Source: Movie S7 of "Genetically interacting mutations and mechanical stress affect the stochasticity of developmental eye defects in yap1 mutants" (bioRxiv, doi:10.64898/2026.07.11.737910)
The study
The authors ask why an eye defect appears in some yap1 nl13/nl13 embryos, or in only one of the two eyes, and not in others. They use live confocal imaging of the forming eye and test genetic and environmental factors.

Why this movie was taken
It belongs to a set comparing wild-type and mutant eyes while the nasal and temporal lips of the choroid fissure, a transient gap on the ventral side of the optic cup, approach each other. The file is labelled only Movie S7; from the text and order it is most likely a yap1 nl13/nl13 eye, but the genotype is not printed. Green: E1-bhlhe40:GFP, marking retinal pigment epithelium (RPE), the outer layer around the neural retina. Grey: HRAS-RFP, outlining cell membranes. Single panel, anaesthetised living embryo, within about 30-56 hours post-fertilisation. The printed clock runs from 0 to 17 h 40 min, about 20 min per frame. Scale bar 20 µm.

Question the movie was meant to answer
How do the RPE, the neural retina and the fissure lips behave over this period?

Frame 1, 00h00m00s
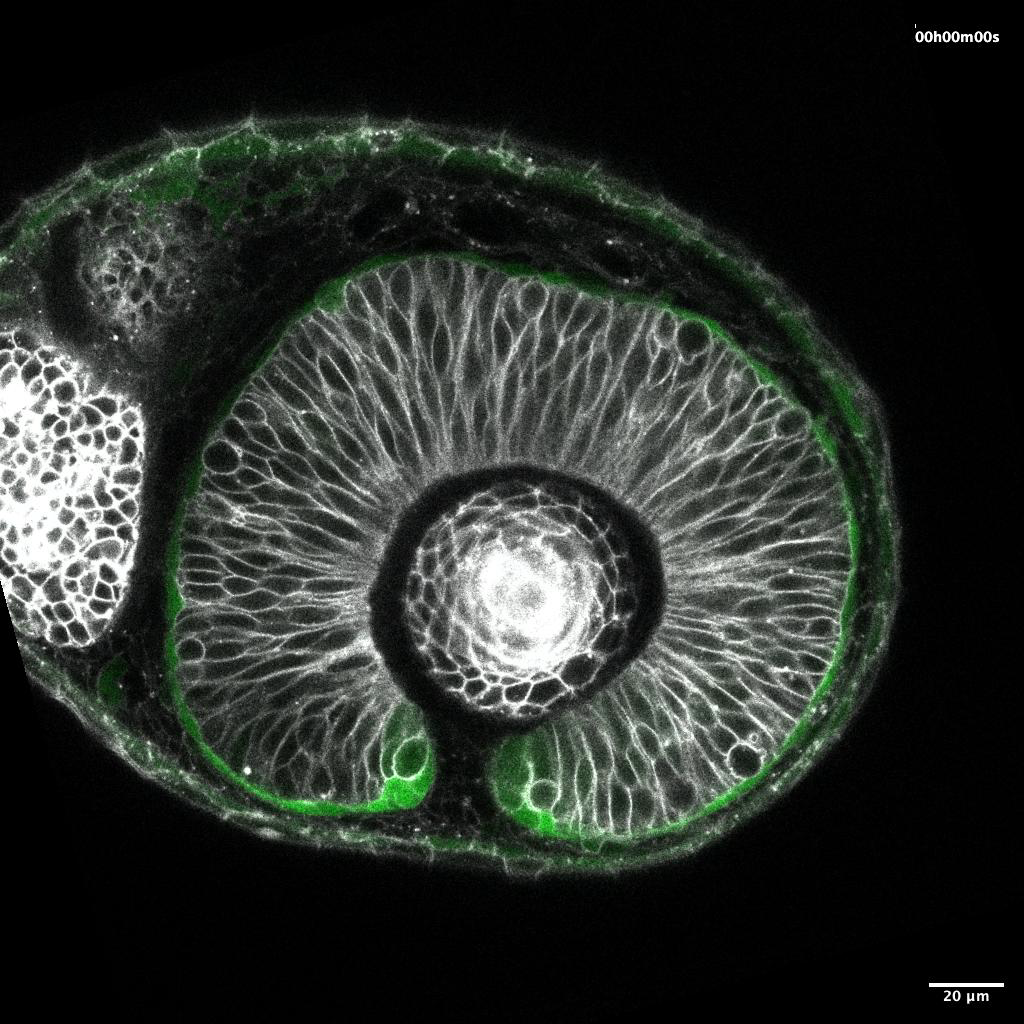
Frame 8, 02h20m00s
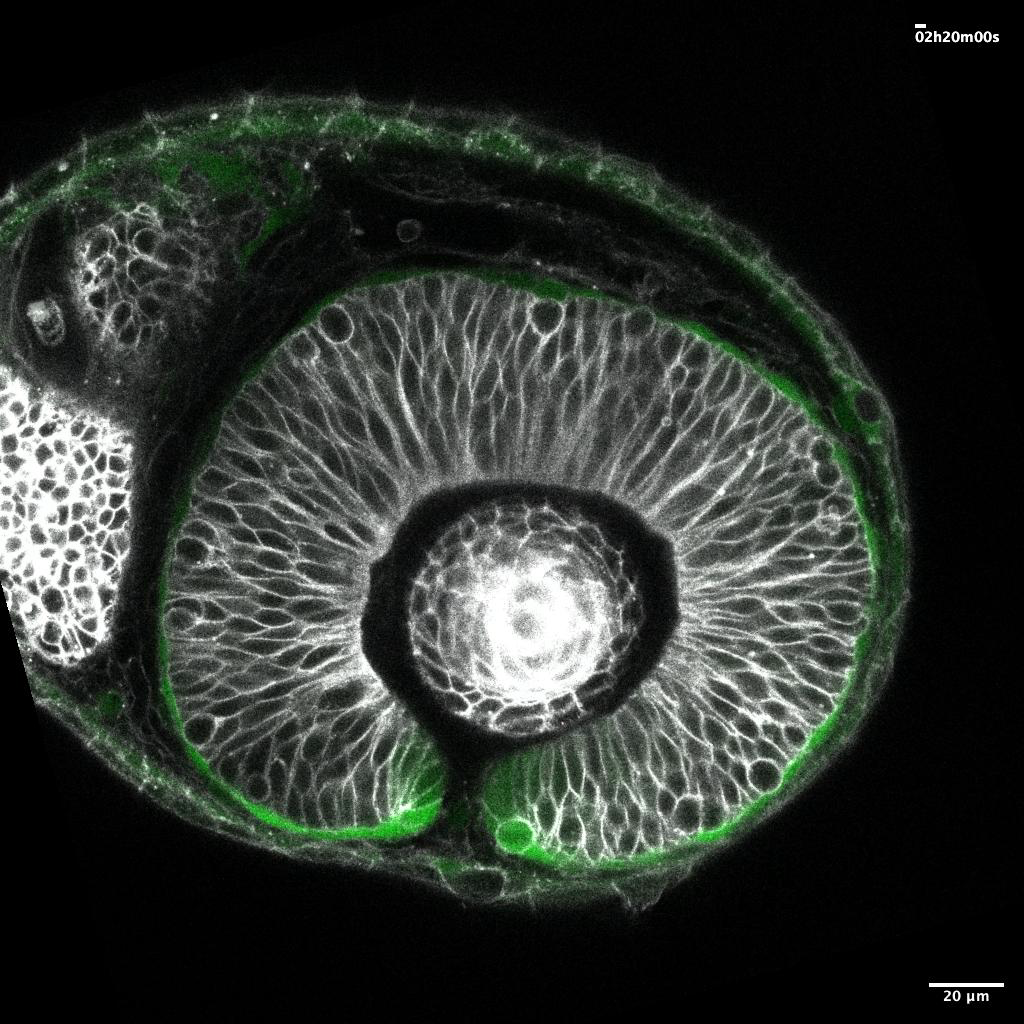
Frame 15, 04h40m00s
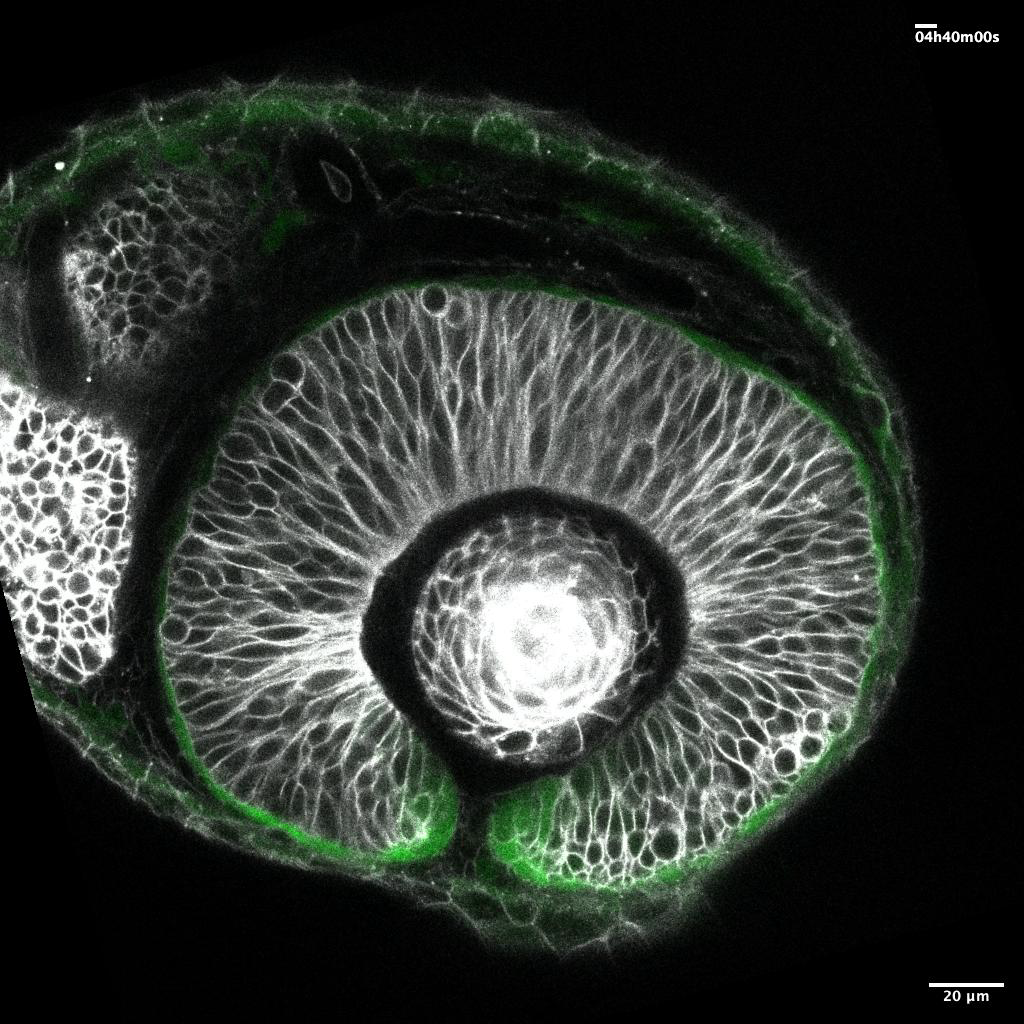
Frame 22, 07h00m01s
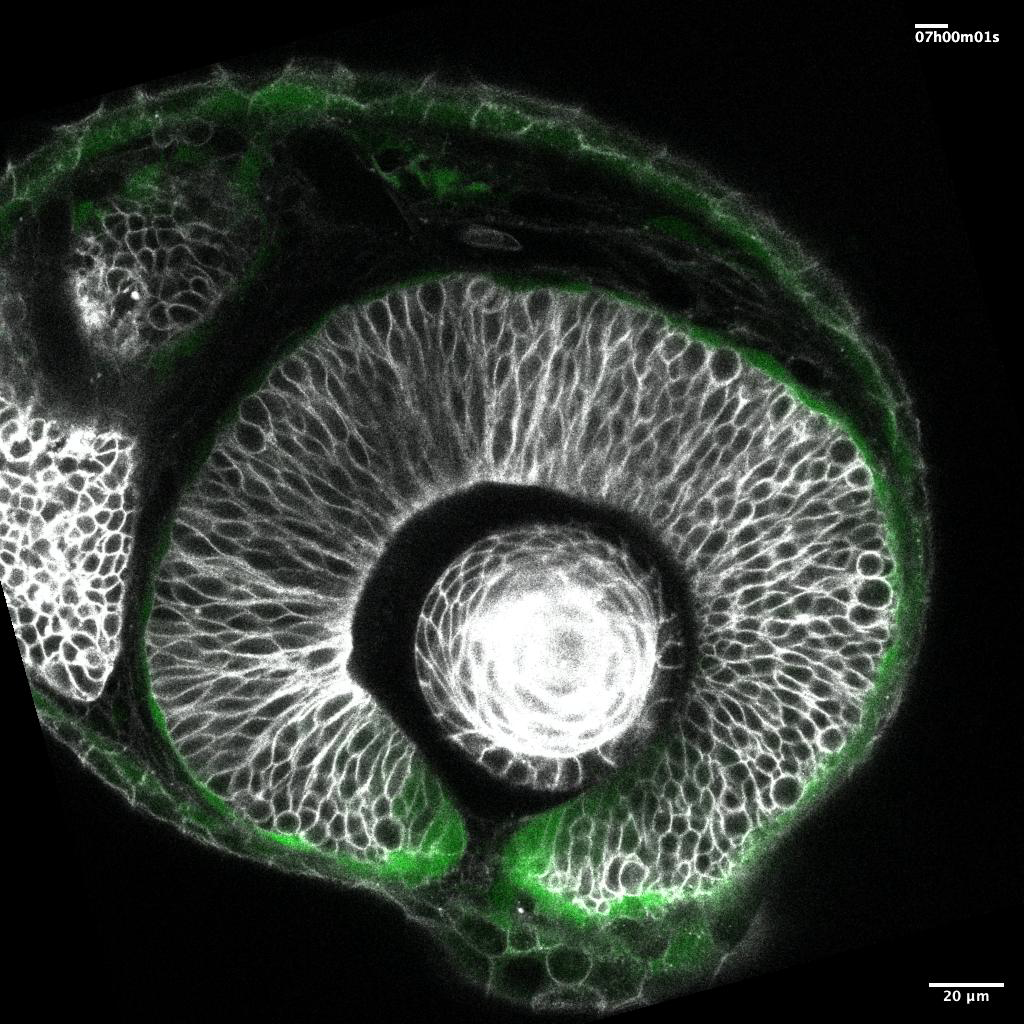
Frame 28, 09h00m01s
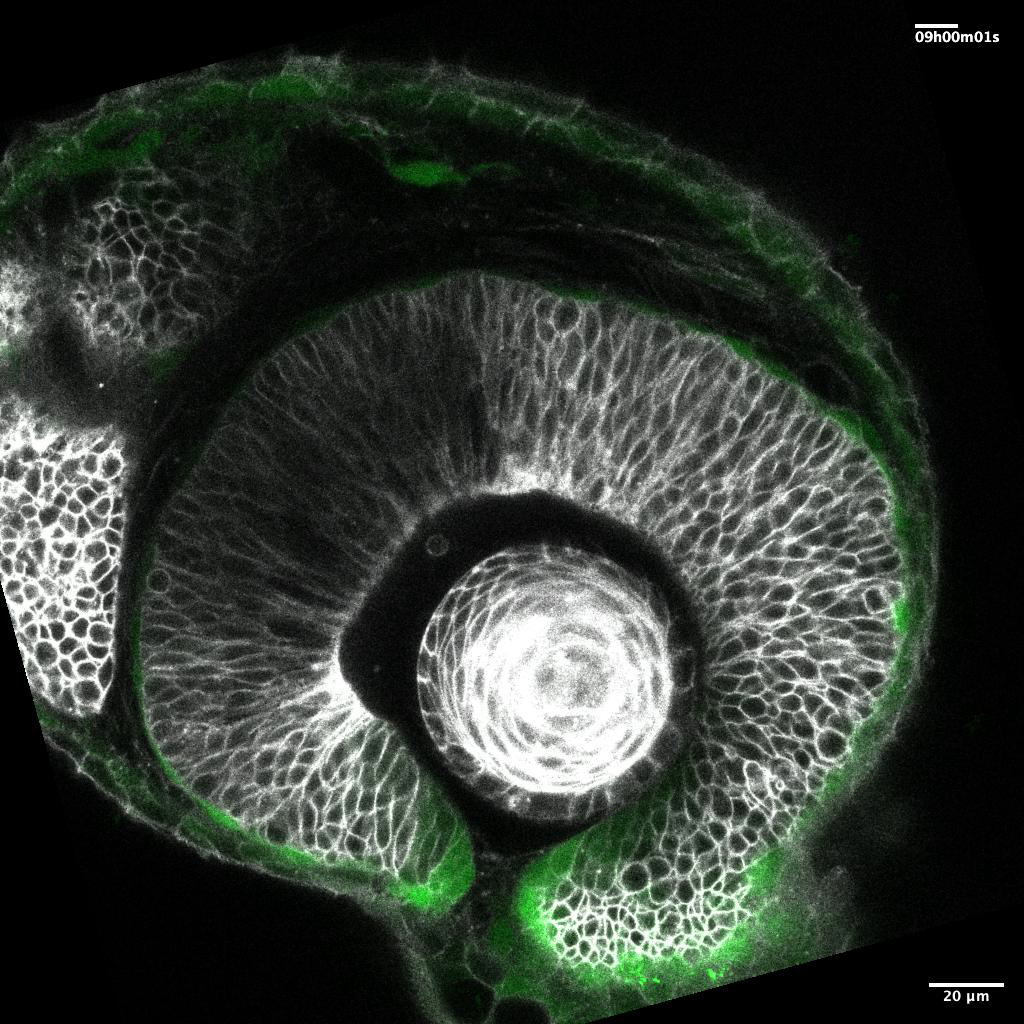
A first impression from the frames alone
Surface-cell swelling precedes the lip bulge and the ragged RPE. Large membrane-outlined surface cells are already present by about 2-4 h (frames 7-13), while the RPE above them is still an even thin band. The lip bulges clearly only by about 7 h, and the RPE turns clumpy at 7 h and later. The notes ask whether weak RPE releases the retina or an expanding lip tears the RPE. This order adds a third option: the overlying epidermis or mesenchyme changes first, by fluid uptake, lost adhesion or local stress, and removes an outer restraint. The order is seen; the causal chain is inference. A lip pushing from outside this section could also deform the surface first.

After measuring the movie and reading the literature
Covering tissue thickens before the eye bulges
In 2 of 2 filmed zebrafish eyes that rupture at the bottom (yap1 mutants, by matching to the paper's figure), the tissue covering one lip of the closing gap thickens 1.7 and 4.7 hours before the pigment layer beneath it moves outward in the filmed slice, and this does not happen in the 1 wild-type eye; what causes it, and whether it helps the eye to rupture, is untested.

The main gap first: no z-stacks or non-rupturing mutant eyes were available, so neither the order in other planes nor any causal role for the skin could be tested.

The choroid fissure closes beneath a thin covering of skin. In Movie S7 this covering stops being thin over the far lip well before the lip herniates: one large outlined cell by frame 6, several tiers by frames 12-16, rounded cells of about 10-18 um by frames 19-25.

I measured the distance from the outer RPE edge to the embryo surface along rays from the lens. Over the lip it is 10.5 um at the start, 12.0 at 3 h, 16.5 at 4 h and 22.6 at 7 h, while a reference arc of the same eye thins from 11.6 to 5.3 um. The layer passes its onset threshold at 3.33 h and the RPE edge at 5.0 h. In Movie S6 the times are 3.67 and 8.33 h. In Movie S5, matching the wild-type panel, the lip layer stays at 10-12 um to 10 h. So the order holds in 2 of 2 rupturing eyes and thickening is absent in 1 of 1 wild type.

Part of the first reading fails. The RPE was never an even band, and its patchiness does not rise clearly until about 10 h, after the lip reaches the field edge. Other measurements weaken a simple surface-first order: retinal cell profiles in the lip change before (S6) or with (S7) the skin, though also in wild type, and skin-edge blur rises before thickening in S6.

I favour an early failure beside or beneath this section, with the covering tissue as its first visible sign (about 50%). Yap restored in the RPE rescues the eye, which argues against a primary skin fault. Skin detachment in yap1;wwtr1 double mutants, the nearest known result, keeps skin loosening possible (about 15%), as does an independent skin reaction (about 15%). Section tilt alone is unlikely but not excluded.

The text read does not mention the skin, but Fig. 3B and C show thick surface cells already at re-zeroed t=0. I found no paper describing this order.

The authors' z-stacks of all seven imaged mutant eyes, scored blind for first skin thickening, RPE gap and lip movement in any plane, would decide. Two mutant eyes and one control are the whole basis here.

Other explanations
B (about 15%). The covering tissue changes first in all planes and removes an outer restraint. For: leads of 1.7 h (S7) and 4.7 h (S6); in S6 the RPE edge stays at 62-65 um to 6 h while the surface moves 76 to 86 um; skin separates from underlying tissue in yap1;wwtr1 double mutants. Against: RPE-only rescue; lip retinal profiles change as early; no force test.
C (about 15%). Skin reacts independently in yap1 mutants without contributing. For: Yap1 is nuclear in basal epidermis and double loss alters its fibronectin and attachment. Against: those are double mutants at earlier stages; a general skin defect does not explain confinement to the lip.
D (about 12%). Plane drift cuts the skin obliquely. For: retinal profiles become rounder, so section geometry changes. Against: wild-type lip coherence falls similarly (0.68 to 0.42) without thickening; tiers of rounded cells appear. Not excluded without z-stacks.
E (about 8%). Light, mounting or poor health swells the skin. For: cells look swollen. Against: wild type filmed as long and every 15 min is not affected; only one control, laser settings unknown.

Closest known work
Nearest opened: PMC5773182 (passages), yap1;wwtr1 double mutants in which presumptive epidermis separates from underlying tissue with faulty fibronectin. Same: Yap and skin coming loose. Different: tailbud at 16-20 somites, double mutant, no eye. Left as new: local thickening over one fissure lip before the RPE moves in the same plane, 2 of 2 eyes.
PMC9197390 (opened, passages): double-mutant basal epidermal cells stay smaller and die; the opposite size change.
PMC13015408 (opened, passages): yap1/wwtr1 coloboma from fissure-edge cells turning into retina; no live imaging of skin.
PMC5826230 (opened, passages): fissure closure and periocular mesenchyme; no skin thickening in passages read.
PMC8530511 (abstract only): RPE stretching shapes the optic cup.
PMC4973367 (abstract only): atp1b1a mutants, epidermal change under hypotonic stress.
PMC8496789 (abstract only): rounded epidermal cells in myosin Vb mutants.
One direct search for skin change before retinal protrusion found nothing.

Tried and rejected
Retina-edge thickness: captured surface membranes in S6, replaced by GFP-based edges. Watershed of surface cells: over-segmented, so cell enlargement is by eye only. RPE patchiness as an onset clock: high at the start, no rise before the lip leaves the field. Coherence as proof of section tilt: falls in wild type too, yet its early fall in mutant lips also counts against a surface-first order. S5 reference arc: edge blur too large. S3 not usable.

